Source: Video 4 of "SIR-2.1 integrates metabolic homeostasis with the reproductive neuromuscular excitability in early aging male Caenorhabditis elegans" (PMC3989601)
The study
The authors use mating of male C. elegans to study how behaviour changes in early adulthood, comparing wild-type males with males lacking the metabolic regulator SIR-2.1.

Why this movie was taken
It is the wild-type example, a 2-day-old adult male ("wild type" here includes the him-5 mutation, which yields males; the imaging strain also carries pha-1 and lite-1) mating with a paralysed hermaphrodite. The male's sex muscles, including those attached to the copulatory spicules, express G-CaMP3 (brighter when calcium rises) and DsRed (calcium-independent reference), recorded simultaneously. The hermaphrodite also carries DsRed. Two pseudo-coloured panels sit side by side, probably the two channels of one view; which is which is not labelled. Blue is probably low and red high signal, but there is no colour key. The printed clock runs from 5:29.96 to 5:48.07 (min:s), about 18 s; about 91 distinct frames, so roughly 0.2 s apart. No scale bar.

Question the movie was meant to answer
Does the calcium signal in the male's spicule-associated muscles change during mating, and if so when and where?

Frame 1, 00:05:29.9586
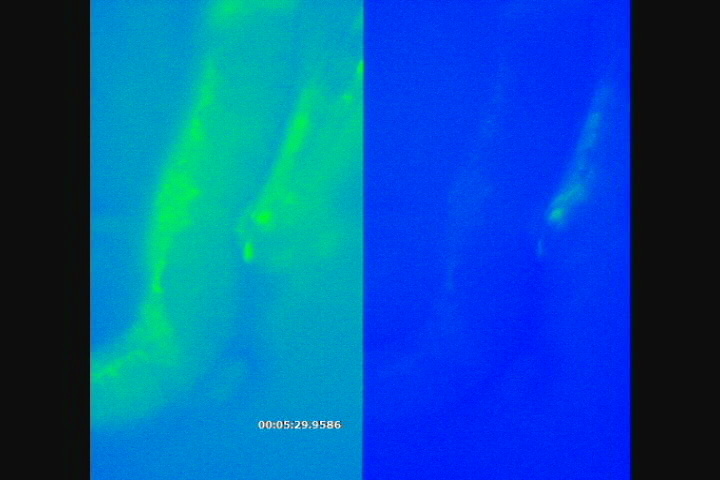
The system is the copulatory motor apparatus of a male *C. elegans* pressed against a paralysed hermaphrodite. The male's tail houses two hardened spicules, moved by protractor and retractor muscles and assisted by neighbouring sex muscles, including the anal depressor. In earlier work, sensory neurons around the cloaca detect the vulva and, with the SPC motor neurons, drive these muscles mainly through acetylcholine. Brief, repeated contractions make the spicules prod the vulval slit, and a sustained protractor contraction pushes them through before sperm transfer. Calcium entry triggers contraction, so G-CaMP3 should report muscle activation, while DsRed helps separate this from movement or focus changes. The experiment asks when and where this activation occurs in a wild-type male at day 2, as a reference for males lacking SIR-2.1.

The male's sex muscles are probably the slender, tapering tissue with a bright spot near its lower end, distinct in both panels; the longer, curved tissue beside it, strong in only one, is probably the hermaphrodite. The putative muscles show only low-to-moderate signal, with no intense activation evident. That fits muscles at or near rest, but one frame gives no baseline, and neither channel identity nor spicule position is certain.

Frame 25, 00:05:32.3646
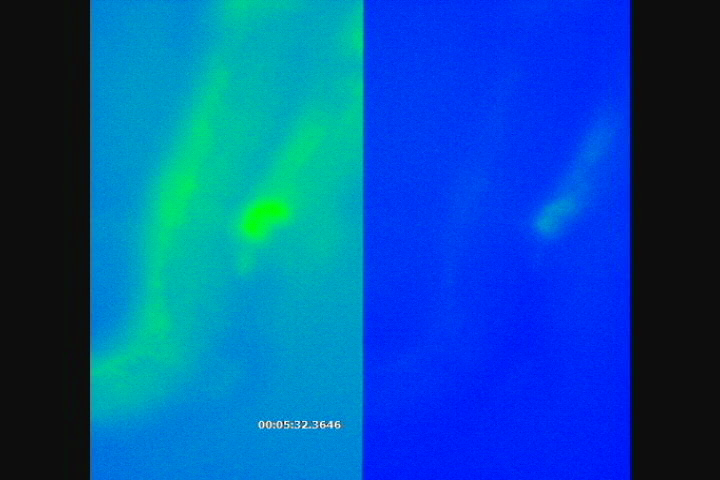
The male's tail slides backward and presses toward the hermaphrodite, and as it stops there the sex muscles near the cloaca switch on. Over the first second the muscle group travels about 60% of the length of the band it will form. The calcium jump then comes mostly between 5:30.8 and 5:31.2: the putative G-CaMP3 signal at the tail end of the muscle strip nearly doubles relative to putative DsRed, while the ratio in the strip further forward does not change. This order suggests that contact at the vulva triggers the muscles. The hermaphrodite's gut, strong only in the putative G-CaMP3 panel, is probably autofluorescent.

The tail-end muscle also reorganises into a compact, bent band, as expected if it is shortening. The site fits the spicule protractors, anal depressor and gubernaculum muscles, driven by cholinergic input, but individual cells cannot be resolved. Both panels then lose focus, so the falling peak need not mean falling calcium; the ratio stays high through the blur, so activation outlasts a brief twitch. In related recordings, sex-muscle calcium peaks on spicule insertion (PMC4103683), so the surge may mark insertion, although no spicule is seen entering.

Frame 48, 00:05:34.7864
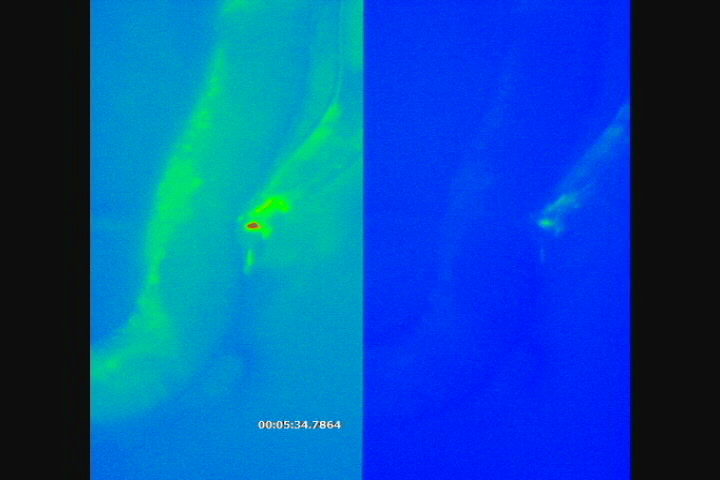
The sex muscles near the cloaca are still active when focus returns, so the earlier drop in peak signal was optical. At 5:32.8 the putative G-CaMP3 signal is strong in two parts: an arched band and a compact spot at the tail end. Over the next two seconds the band's signal roughly halves, but its putative DsRed signal falls by about 40%, so most of this decline is focus, shape or bleaching. Across both parts the G-CaMP3-to-DsRed ratio stays about twice its starting value, and the muscle strip further forward remains weak. The shape barely changes, so the muscles probably hold a contraction with calcium still raised, rather than twitching repeatedly.

That fits a tonic protractor contraction like the one known to hold spicules inserted; in related recordings, sex-muscle calcium eases only slightly after insertion (PMC4103683). Calcium alone still does not prove insertion. The spot was visible in both channels from the start, but only its putative G-CaMP3 signal has since risen strongly, so its brightness now is mostly calcium-dependent. A short rod beyond the tail end, faint in both panels, could be an autofluorescent spicule, but it lies beside the hermaphrodite rather than pointing into her, so its identity is uncertain.

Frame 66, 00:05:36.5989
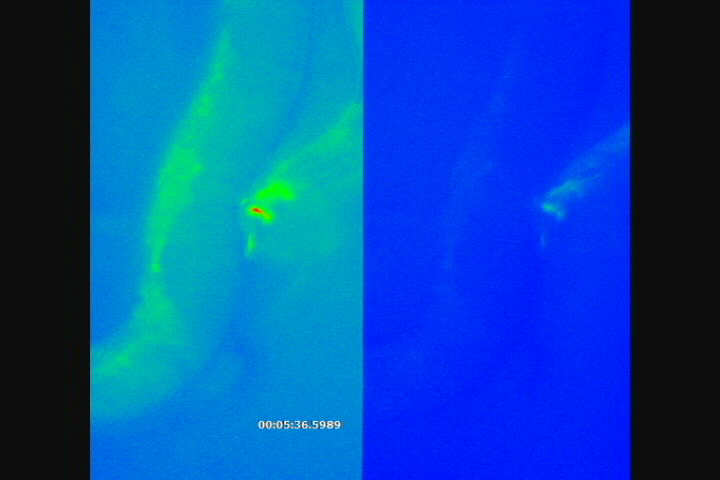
The sex muscles near the cloaca stay active with no new burst, and their calcium does not fall. The putative G-CaMP3 signal changes little while putative DsRed keeps dimming, so their ratio holds or rises slightly, more than twice its starting value, though focus drift could affect the channels differently. A plateau fits sustained cholinergic drive better than repeated prodding.

Male and hermaphrodite meanwhile move together. Between 5:34.8 and 5:36.6 his cloacal muscles shift along her body by nearly half the band's length, and the gut of the hermaphrodite beside them goes most of that distance the same way, while a more distant bend of her body moves less. Because she is paralysed, he is probably pulling her, as expected if he grips firmly or his spicules are anchored in the vulva. His forward muscle strip tilts the opposite way, so his posterior body is probably bending; males are known to hold an arched posture through insertion and sperm transfer (PMC3499252). The short rod travels with the muscles, so it probably belongs to the male. The coupling favours insertion without showing it.

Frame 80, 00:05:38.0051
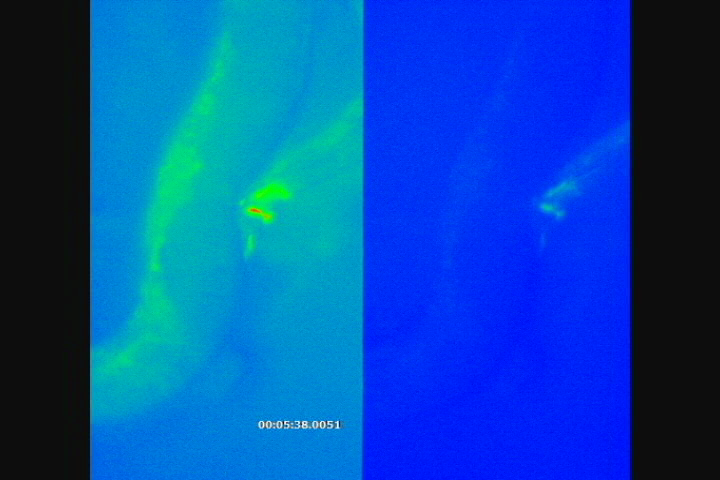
The sex muscles near the cloaca hold their activity for another 1.4 s, with neither a new calcium burst nor a return to rest. The putative G-CaMP3 signal in the arched band stays close to its earlier level, and the muscle strip further forward remains weak. The tail-end spot looks slightly more elongated, but its putative DsRed counterpart also sharpens a little, so focus or a small tilt explains this better than new calcium entry.

The joint movement of male and hermaphrodite has almost stopped, and the muscles and short rod keep their arrangement beside her. The quiet posture, together with the calcium plateau, fits a sustained contraction. Repeated prodding, known from other work to run at 7–11 thrusts per second (PMC3499252), should make the muscles jitter between frames, though sampling at about 0.2 s could miss small, fast twitches. Steadiness alone suits inserted spicules or a male pausing at the vulva; the preceding pull on her body modestly favours insertion.

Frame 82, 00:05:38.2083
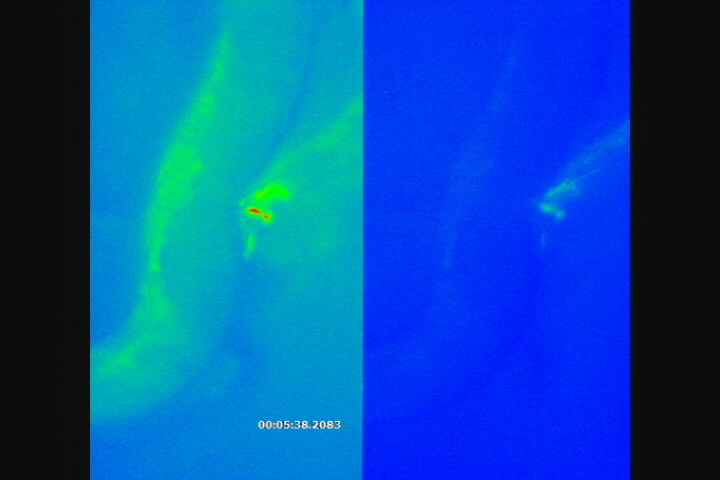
The sex muscles near the cloaca did not visibly change their activity over this 0.2 s, a single sampling step. The putative G-CaMP3 signal holds in the arched band, and the tail-end spot is only marginally brighter, about as much as frames normally flicker, so it does not count as new calcium entry. The band, spot and short rod also keep their positions, so no twitch or spicule stroke shows between these two frames.

This adds little to the case for a sustained contraction. G-CaMP3 fluorescence typically takes a few hundred milliseconds to decay, so rapid calcium pulses could blend into a plateau. The muscles' stillness is therefore better evidence against vigorous prodding than the steady signal, although a fast twitch between frames could be missed. Spicule insertion remains unresolved.

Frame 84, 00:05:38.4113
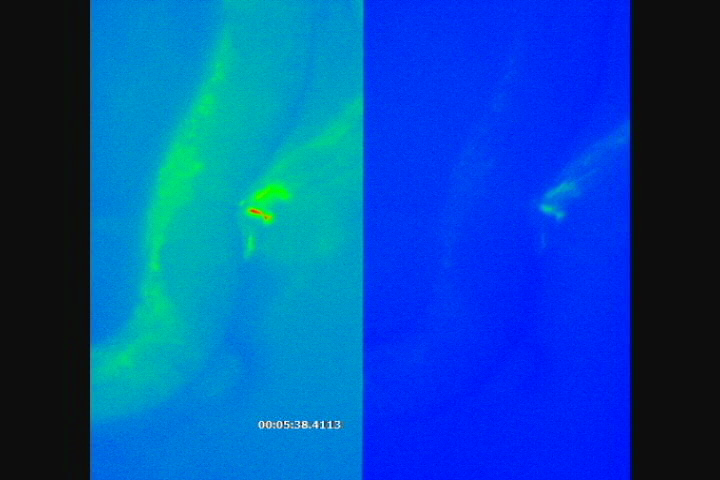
The sex muscles near the cloaca again show no visible change over this single 0.2 s step. The putative G-CaMP3 signal in the arched band and tail-end spot stays within frame-to-frame flicker, and the putative DsRed signal is equally steady. The band, spot and short rod keep their positions beside the motionless hermaphrodite, so neither a twitch nor a spicule stroke is evident.

With focus apparently stable in both panels, the flat signal probably reflects steady calcium rather than optical drift cancelling a real change. G-CaMP3 usually fades over a few hundred milliseconds once calcium falls, so muscles whose ratio to the putative DsRed reference is still about twice its starting value suggest that calcium entry or release continues. This holds for the spot as well as the band: the spot was present from the start, but its putative G-CaMP3 signal has since risen far more than its reference. A tonic contraction remains the likeliest reading, with insertion still unresolved.

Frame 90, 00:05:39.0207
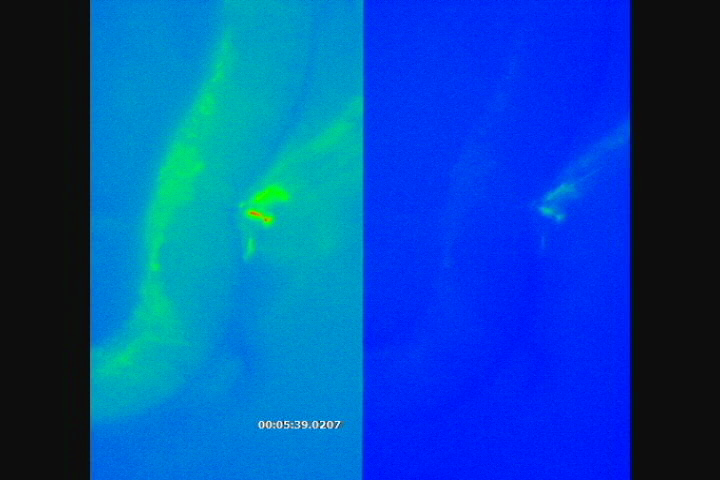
The sex muscles near the cloaca hold the same state for another 0.6 s, with no new calcium burst and no relaxation. The putative G-CaMP3 signal in the arched band stays level. The tail-end spot fades very slightly at its core, too little to count as falling calcium.

The band, spot and short rod slip slightly tailward together, by less than a tenth of the band's length, past an almost motionless hermaphrodite. This is smooth and slow, so it looks like a small postural adjustment rather than a twitch or spicule stroke. Prodding at several cycles per second would probably have displaced the band irregularly in at least one frame, so a sustained contraction, or a pause with calcium still raised, is more likely. Denser packing of shortened muscle cannot account for the raised signal, because it would brighten the putative DsRed as much. Insertion remains unresolved.

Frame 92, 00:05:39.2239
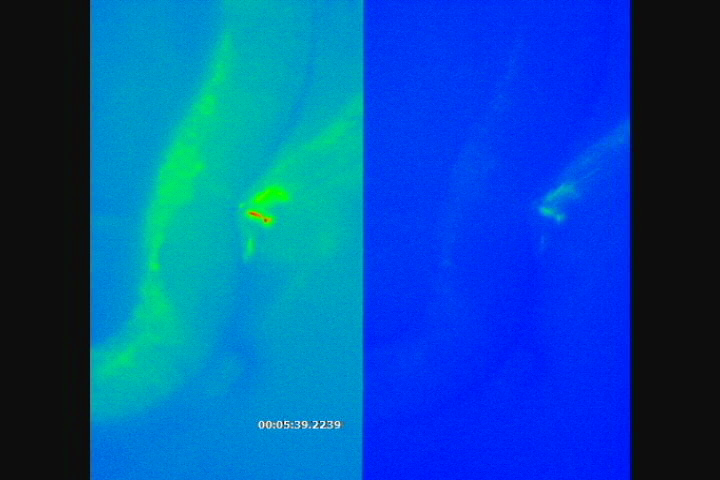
The sex muscles near the cloaca show no clear change in activity over this 0.2 s step. The tail-end spot brightens slightly at its core in the putative G-CaMP3 panel, reversing the slight fade noted before, while the arched band stays nearly level. The hermaphrodite's tissue also brightens a little in that panel. Because she is not described as carrying G-CaMP3, her tissue serves as a rough control, and the shared rise points to a small fluctuation in illumination or focus rather than calcium entering the male's muscle.

The band, spot and short rod keep their positions beside her, so no twitch or spicule stroke is evident. The male probably still holds a sustained contraction, or pauses with calcium still raised; this step cannot separate the two or show whether the spicules are inserted.

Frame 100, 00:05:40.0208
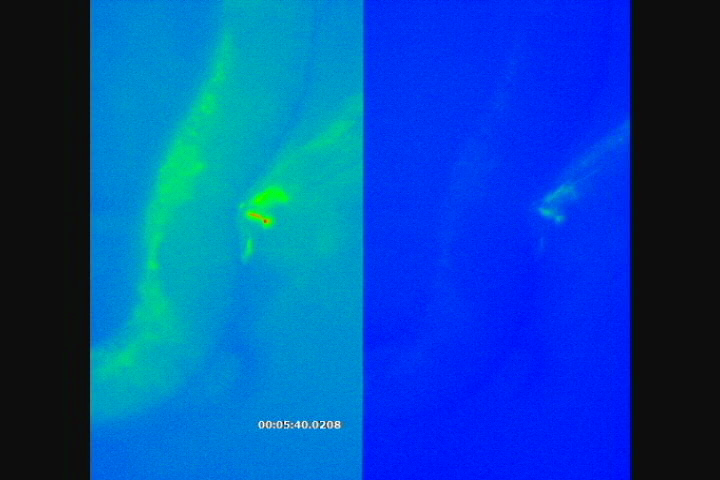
The sex muscles near the cloaca keep their activity for another 0.8 s, with neither a fresh calcium burst nor relaxation. The putative G-CaMP3 signal in the arched band stays level. The tail-end spot fades slightly at its core, but the hermaphrodite's tissue and the surrounding background dim a little too, and the spot's putative DsRed counterpart also weakens. A fade shared this widely points to illumination, bleaching or focus rather than calcium leaving the muscle.

The slow slip continues: since 5:38.0 the band, spot and rod have crept tailward by about a seventh of the band's length, while the hermaphrodite has hardly moved. A smooth creep suits a tilt or gentle repositioning of the tail under a held contraction, and not regular prodding, which would be unlikely to escape every frame over two seconds. The muscle strip further forward remains weak, so raised activity is still confined to the cloacal region. Nothing here shows whether the spicules are inserted.

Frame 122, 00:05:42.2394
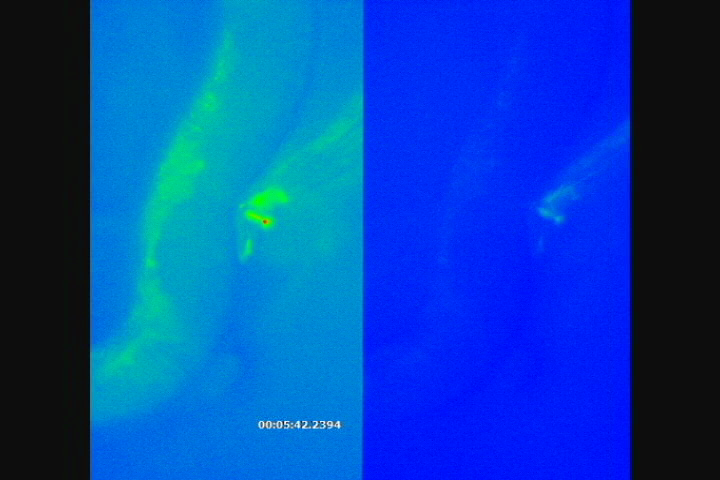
The sex muscles near the cloaca remain in the same quiet, sustained state for another 2.2 s, with no new calcium burst and no abrupt relaxation. The arched band stays nearly level in the putative G-CaMP3 panel. The elongated part of the tail-end spot fades gradually, while its far end stays intense. The fading part loses about a quarter of its putative G-CaMP3 signal, and its putative DsRed signal falls by a similar fraction, so bleaching or a slight focus change, rather than falling calcium, probably explains it. The uneven loss along the spot suits a small tilt better than bleaching alone.

The slow tailward creep has stopped: the band, spot and short rod keep their places beside the hermaphrodite for these two seconds. A held contraction or a pause at the vulva therefore remains likelier than rhythmic prodding, but spicule insertion is still unproven.

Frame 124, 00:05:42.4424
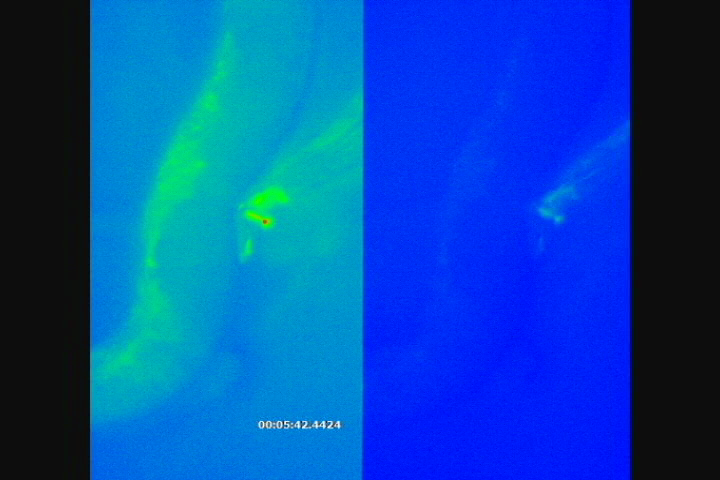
The sex muscles near the cloaca show no clear change in activity over this single 0.2 s step. The arched band and the core of the tail-end spot hold their putative G-CaMP3 signal, so the slow fade of the spot did not visibly continue. The hermaphrodite's tissue and the surrounding background brighten very slightly in the same panel, so any tiny rise in the male is better explained by illumination or focus than by calcium entry.

The band, spot and short rod keep their positions beside her, with no twitch or spicule stroke between these frames. The male probably still holds a sustained contraction or a pause at the vulva. Whether the spicules are inserted remains unresolved.

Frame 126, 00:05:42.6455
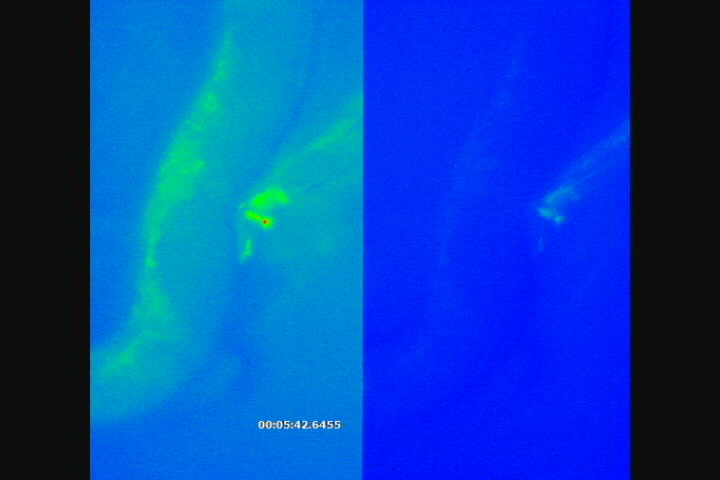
The sex muscles near the cloaca show no clear change in activity over this 0.2 s step. The elongated part of the tail-end spot dims slightly in the putative G-CaMP3 panel, but so do the hermaphrodite's tissue and the surrounding background. This reverses the small shared rise in the previous note, so illumination or focus flicker explains it better than calcium leaving the muscle. The arched band nearly holds its level, and the putative DsRed signal is also close to unchanged.

The band, spot and short rod keep their places beside the hermaphrodite, with no twitch or spicule stroke between these frames. The male probably still holds a sustained contraction or pauses at the vulva. A single step this quiet cannot separate those two, nor show whether the spicules are inserted.

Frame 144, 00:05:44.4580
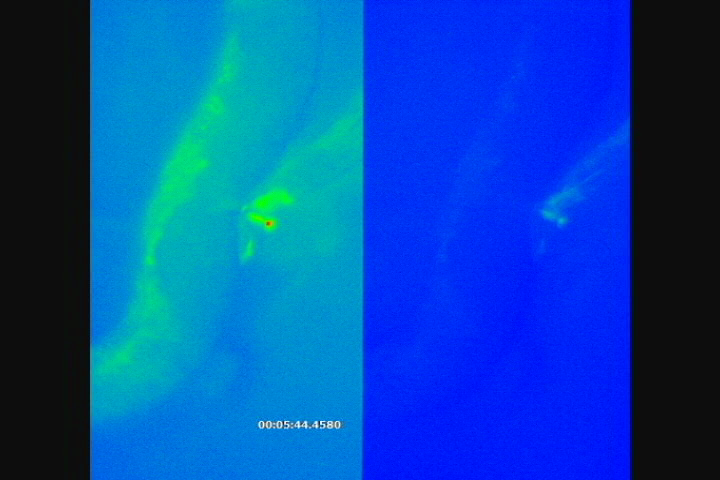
The sex muscles near the cloaca hold their state for another 1.8 s, with no calcium burst and no relaxation. The arched band and tail-end spot keep their putative G-CaMP3 signal, and the small brightening of the band is matched in the hermaphrodite's tissue, so it does not indicate calcium entry.

Mechanics change first. Between about 5:43.3 and 5:43.7 the band, spot and rod make a small, quick shift as a group, roughly a tenth of the band's length, and the hermaphrodite's gut beside them shifts with them while her body further along does not follow. Because she is paralysed, the male probably tugs her, as when they moved together earlier, which suits a firm grip or spicules anchored in the vulva.

From about 5:44.1, within half a second of this shift, weak signal appears inside the hermaphrodite next to the band's tip, and by 5:44.5 it is a faint streak pointing inward. In related recordings both spicules and sperm autofluoresce (PMC4103683), so it could be a spicule or the first ejaculate entering; her own tissue coming into focus is the main alternative.

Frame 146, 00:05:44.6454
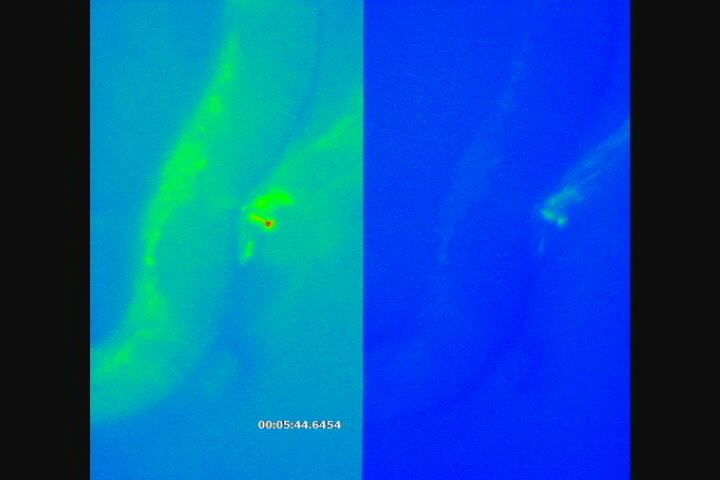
The sex muscles near the cloaca show no clear change in activity over this 0.2 s step. The arched band and tail-end spot brighten in the putative G-CaMP3 panel, but so do the short rod, the forward muscle strip, the hermaphrodite's tissue and even the empty background. Calcium entering the male's muscles could not raise all of these together, so a fluctuation in illumination or camera signal is the likelier cause. A small calcium rise hidden beneath it cannot be excluded, but nothing singles out the spicule region.

The band, spot and rod keep their shape and spacing beside the hermaphrodite, so the quick joint shift was not repeated and no twitch or spicule stroke is evident. The faint streak inside her, next to the band's tip, is still there, which makes random noise less likely, but the flicker hides any small growth. It could be a spicule, early ejaculate or her own tissue. A sustained contraction remains likeliest.

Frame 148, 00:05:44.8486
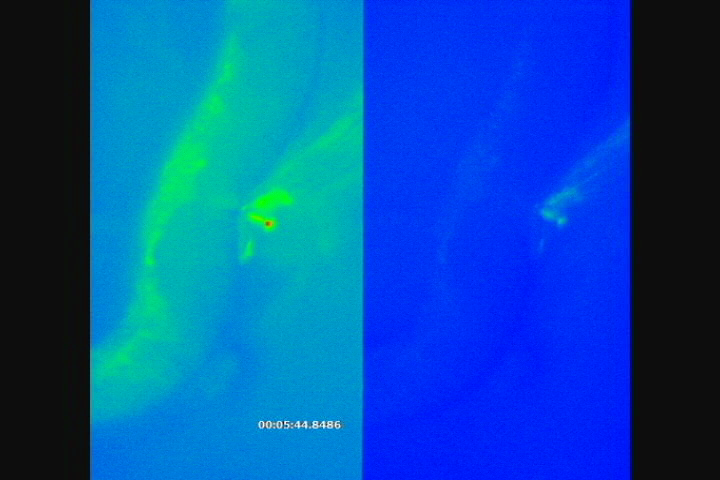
The sex muscles near the cloaca show no clear change in activity over this 0.2 s step. The arched band and tail-end spot dim slightly in the putative G-CaMP3 panel, but so do the short rod, the forward muscle strip, the hermaphrodite's tissue and the background. This undoes the shared rise of the previous note, which strengthens the reading that it was illumination or camera flicker: a real calcium rise would have stood out in the male's muscles.

The streak inside the hermaphrodite does change. It grows stronger relative to the surrounding tissue while everything else dims, and its inner end reaches further from the band's tip, by about a third of the band's length. The band, spot and rod do not move, so no spicule thrust accompanies it. An extension inward from the contact site, with the male's muscles holding still, suits material entering her through the vulva, although tissue drifting into focus cannot be excluded from so short a step.

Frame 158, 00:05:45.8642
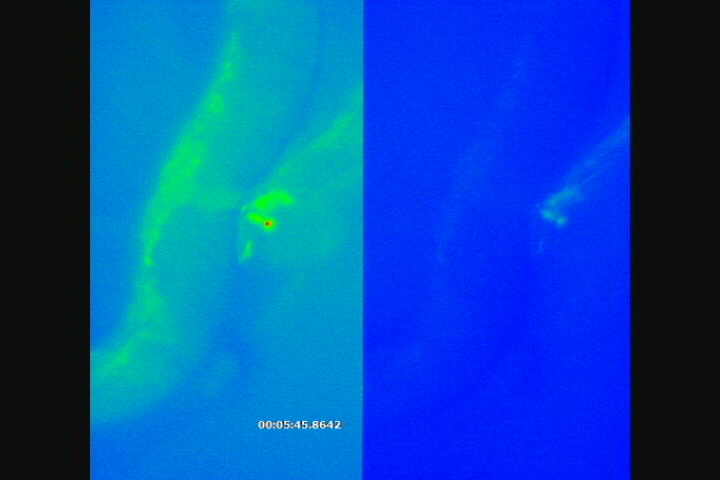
The male appears to be transferring ejaculate: the streak inside the hermaphrodite fills rapidly while his sex muscles hold steady with no new calcium burst. Over this second it roughly doubles in strength and broadens, and its inner edge reaches the tissue next to her gut by about 5:45.5. Since 5:44.1 its leading edge has advanced from the band's tip over about one band length, with places near the male brightening before those further in. Tissue on either side does not brighten in the same way, so illumination flicker does not explain it.

In related recordings sperm are autofluorescent and are detected in the uterus about 15–20 s after insertion (PMC4103683), and seminal fluid precedes them (PMC3219595). This signal started about 13 s after the calcium surge at 5:31, close to that schedule if the surge marked insertion. It is far weaker in the putative DsRed panel, as gut autofluorescence is. A rigid spicule would not be expected to broaden this way without a thrust. Slight focus drift may contribute, and no individual sperm are resolved, so transfer is probable rather than proven.

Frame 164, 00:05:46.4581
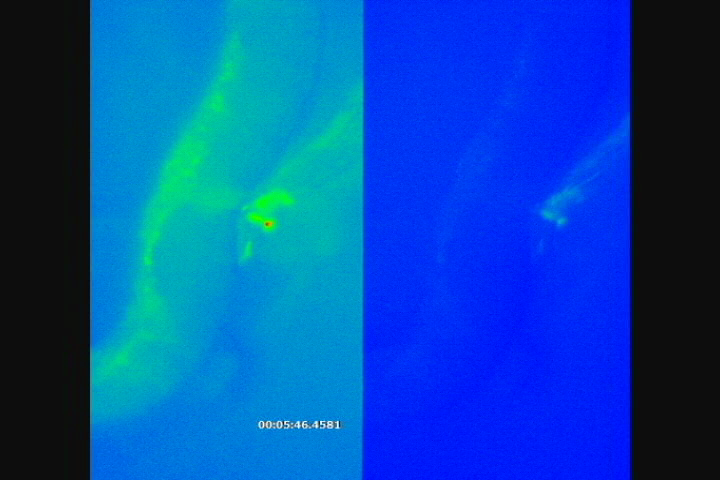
The sex muscles near the cloaca show no clear change in activity over this 0.6 s. The putative G-CaMP3 signal in the arched band and tail-end spot stays within flicker, and the muscles and short rod keep their positions, so the male probably maintains the sustained contraction.

Inside the hermaphrodite, the streak between the band's tip and her gut keeps strengthening, by about a quarter, and widens into a diffuse patch without any thrust from the male. Its inner end no longer advances, so the signal now fills a space already reached rather than extending further. That breadth suits a slender spicule poorly and fits ejaculate accumulating in the uterus just inside the vulva. Almost nothing appears in the putative DsRed panel, as expected for autofluorescence like that of her gut. Vulval or uterine tissue slowly coming into focus remains possible, but the earlier spread inward from the contact site makes it less likely.

